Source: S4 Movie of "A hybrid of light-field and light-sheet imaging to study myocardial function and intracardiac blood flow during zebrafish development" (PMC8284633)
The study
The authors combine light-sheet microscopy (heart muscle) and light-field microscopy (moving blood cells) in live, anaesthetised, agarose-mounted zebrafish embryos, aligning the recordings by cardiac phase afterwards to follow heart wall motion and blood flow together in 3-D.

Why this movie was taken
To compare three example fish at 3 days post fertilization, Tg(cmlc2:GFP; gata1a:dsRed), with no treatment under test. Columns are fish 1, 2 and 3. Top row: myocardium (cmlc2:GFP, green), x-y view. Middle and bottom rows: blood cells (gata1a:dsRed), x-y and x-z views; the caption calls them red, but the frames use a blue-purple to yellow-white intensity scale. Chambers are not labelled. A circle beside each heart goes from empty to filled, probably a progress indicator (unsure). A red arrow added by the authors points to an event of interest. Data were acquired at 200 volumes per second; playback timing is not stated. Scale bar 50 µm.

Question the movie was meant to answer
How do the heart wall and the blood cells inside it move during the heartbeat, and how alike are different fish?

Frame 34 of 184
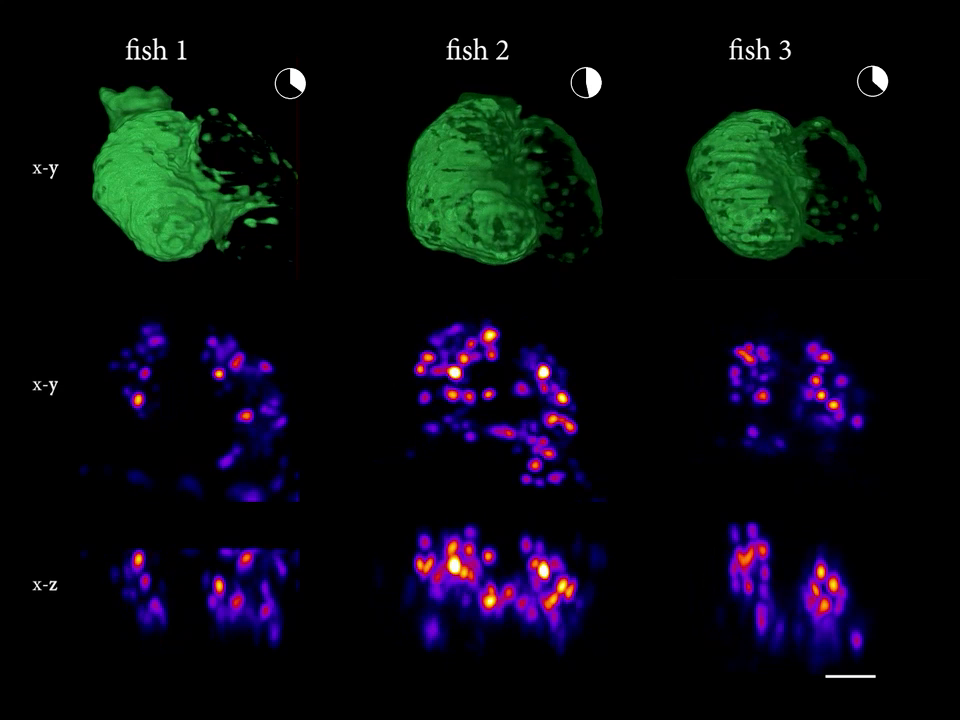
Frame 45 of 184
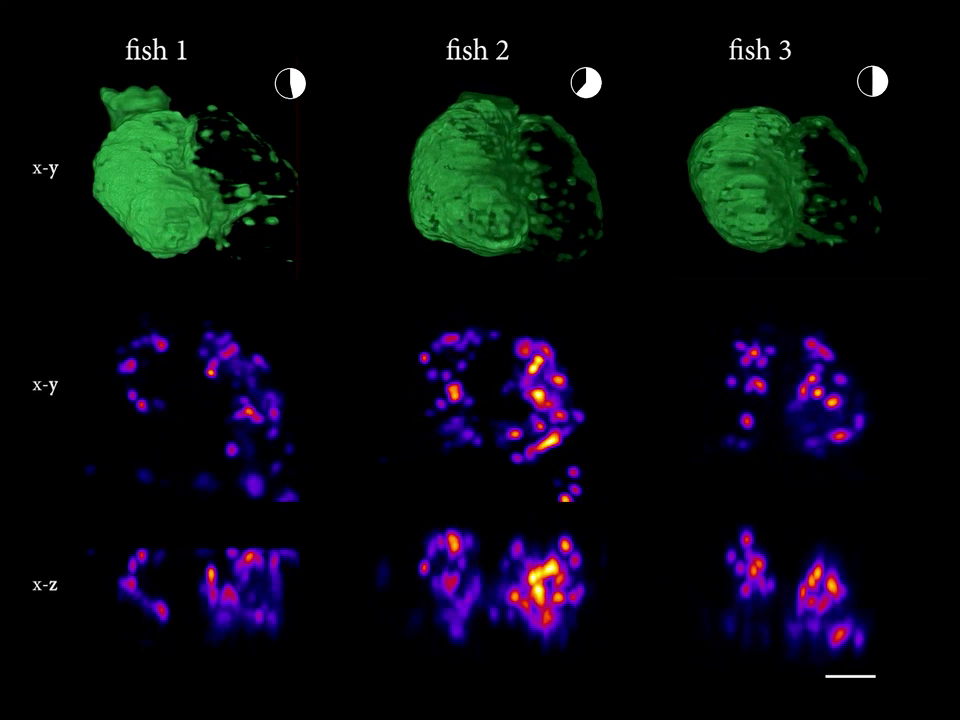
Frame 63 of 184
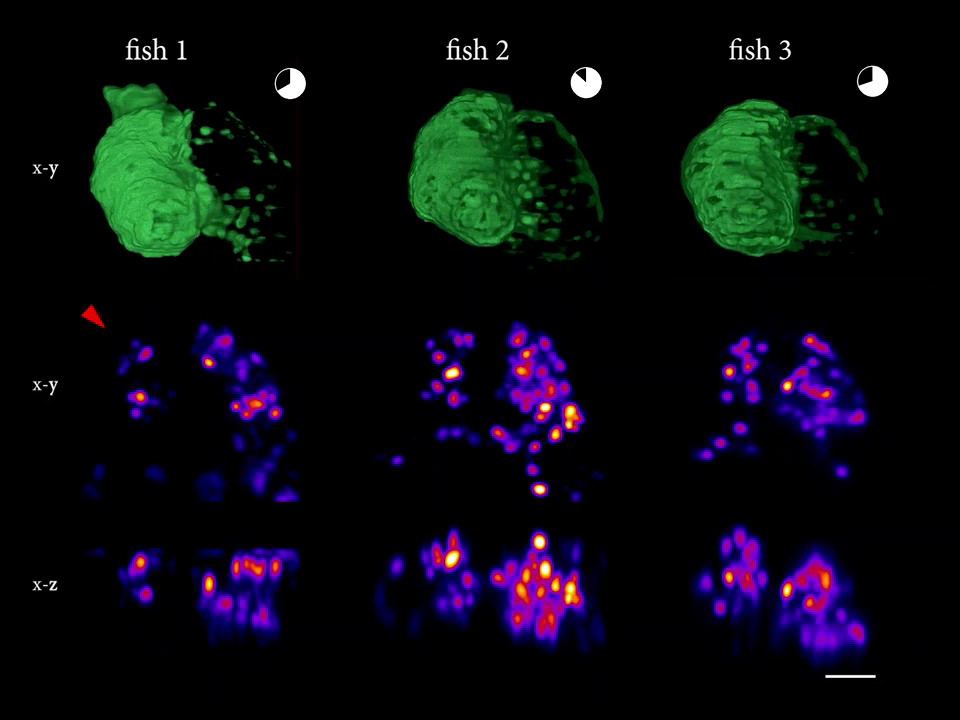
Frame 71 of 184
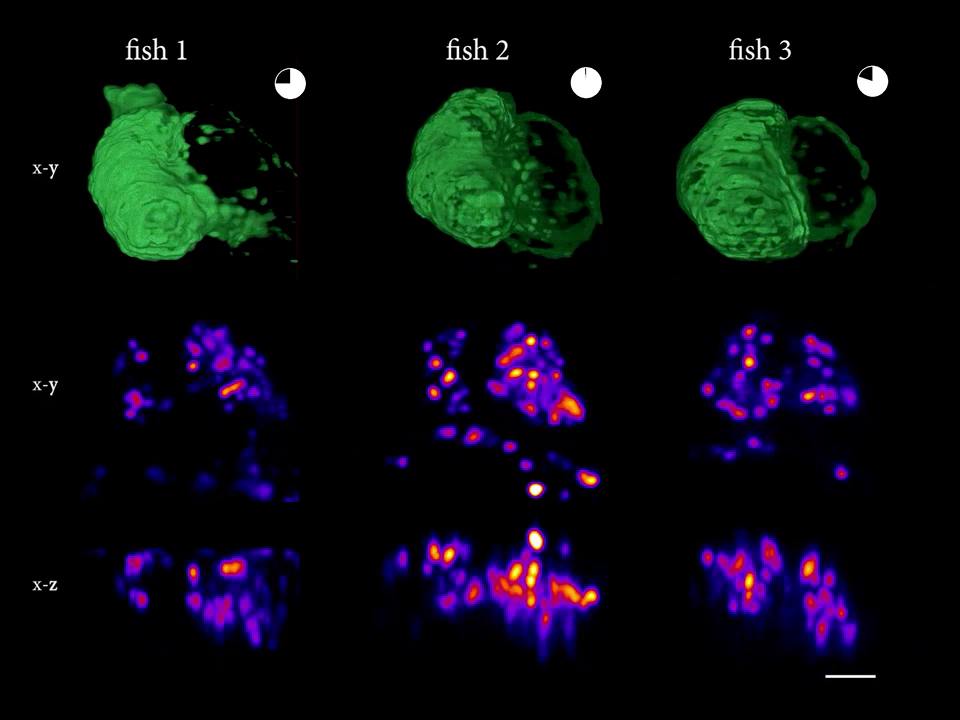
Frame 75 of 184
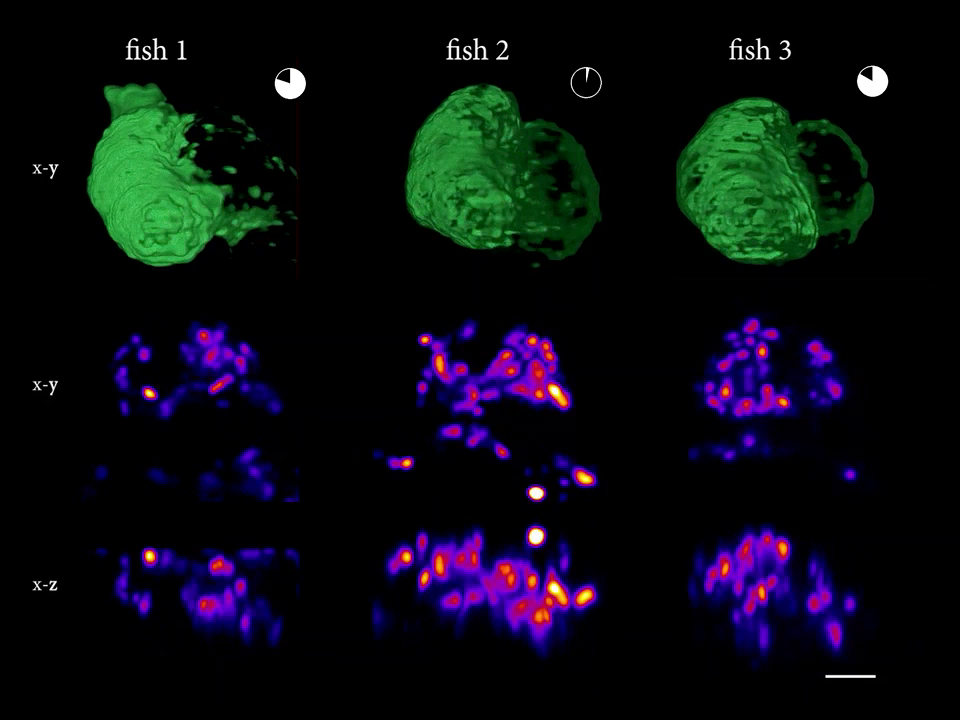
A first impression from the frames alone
A deep file of erythrocytes passes under the ventricle and joins a second stream entering the atrium during ventricular systole. Seen: in fish 2 a line of erythrocytes runs along the lower edge of the ventricle into the atrium (about frames 26-66 and 97-141), while the strip at the canal stays empty. In x-z it lies deeper than most ventricular cells, and some cells start beyond the far side of the ventricle. Other cells enter the lower atrium from the opposite side. Known: embryos return blood through paired common cardinal veins. Inference: this is a second venous inlet filling the relaxing atrium. In x-y alone it could be mistaken for regurgitation.

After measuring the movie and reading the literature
Vein under the ventricle probably feeds the atrium
In these 3-day-old zebrafish, a line of blood cells that seems to run out of the ventricle into the atrium is probably a normal body vein passing beneath the ventricle, although only a few cells could be traced back to beyond the ventricle's edge and no vessel wall was labelled.

An embryonic fish heart has one atrium filled by veins and one ventricle that ejects forward. In fish 2 a row of red cells travels from beneath the ventricle to the atrium. In a flat view this looks like a leak back through the valve. The first reader proposed a vein.

First, what could not be tested. Deciding between vein and leak needs 3-D cell tracks or a labelled vessel wall. The movie holds only projections, and my attempt to compare the row's depth with cells crossing the valve found no usable tracks.

The row itself is real. In fish 2, 31 of 64 tracks in the band moved right by more than 8 px and 4 moved left. Flow is fast at frames 37-72, near zero at 73-108, and fast again. But the matching start of the first beat was not near zero (1.6 px/frame), so timing is pulsatile rather than cleanly locked. Ventricular phase was judged from the pictures; its lower edge is 14-16 px higher at frame 60 than at frames 40 and 94. Fish 2 freezes after frame 142, leaving two beats.

Origin is the weak point. Of 18 deep rightward tracks, 5 start beyond the ventricle's visible edge and 1 was followed to the atrial side, with a possible swap. In x-y, 1 of 31 starts beyond the edge. File cells are 17 px deeper on median than upper ventricular cells, but ranges overlap. A second stream enters from lower right (a check plot). The canal strip is nearly, not completely, empty.

Other fish make the stronger case. All 3 fish here have a mainly rightward band (fish 1 10 right, 0 left; fish 3 36 and 3), and fish 1's is separated from the ventricle by a dark gap. The 3 dpf fish of S2 has one whose cells swing back and forth (9 and 4). I saw no clear band at 4 or 5 dpf.

Best explanation, about 85%: normal venous return, probably by a common cardinal vein meeting its partner at the atrial inlet. The direction is seen; the vessel is inferred. Leak from the ventricle could still account for some cells.

The paper's text does not describe this stream, but S7 Fig A plots tracks running beneath the outlined ventricle into the atrium. Of the figures, S1-S3, S5 and S6 were not opened. Backflow into the sinus venosus at about 3 dpf is already reported (PMC5946799). The finding is ordinary. Its value is a caution against reading this row as regurgitation.

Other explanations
1. Ventricle-to-atrium regurgitation as the main source of the fish 2 file: about 10%; a minor share is not excluded. For: 30 of 31 bridge tracks first appear inside or right of the ventricle's projected outline; the source reports reversal at 3 dpf. Against: some cells come from beyond the edge; similar bands lie apart from the ventricle in fish 1 and in S7A.
2. Reconstruction or tracking artefact: about 2%. For: axial blur, greedy linking, one window-border end point. Against: discrete cells move coherently in both beats and in 3 of 3 fish; frozen frames of fish 2 were excluded.
3. Another vein or free flow over the yolk: about 3%. For: no vessel label, cropped field. Against: nothing direct; it would still be venous return.

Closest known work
PMC8284633 (source, opened): S7A plots the band without describing it. Nearest result.
PMC5946799 (opened by passages): SPIM-µPIV in one ~3 dpf heart; forward atrial flow and backflow into the sinus venosus. Same: phase-dependent inlet flow. Differs: the passages read do not describe two converging veins.
PMC2773122 (opened by passages): retrograde flow through the AV canal before valves form; the rival phenomenon.
Searches for common cardinal vein flow returned no close open paper; that anatomy is textbook knowledge, recalled and not tested here. What is left as new: nothing beyond a caution about reading x-y projections.

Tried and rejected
Gap x-z profile: file frames and AV-crossing frames gave the same mean z (587-588 against 584-586), because other cells share those columns; no discrimination.
Depth against AV-crossing tracks: the filter found 0 tracks, so that comparison, which the 'deep' claim needs, could not be made.
Shallow ventricular control: 25 right, 14 left of 117, so rightward bias is not unique to the deep band, though weaker there (deep: 29 right, 6 left of 91).
Green-edge measure: the rows include the fish label, so only the bottom edge is used.
4 and 5 dpf fish: no clear band in the time-sum; not tracked. One script failed on an undefined slice and was rerun.

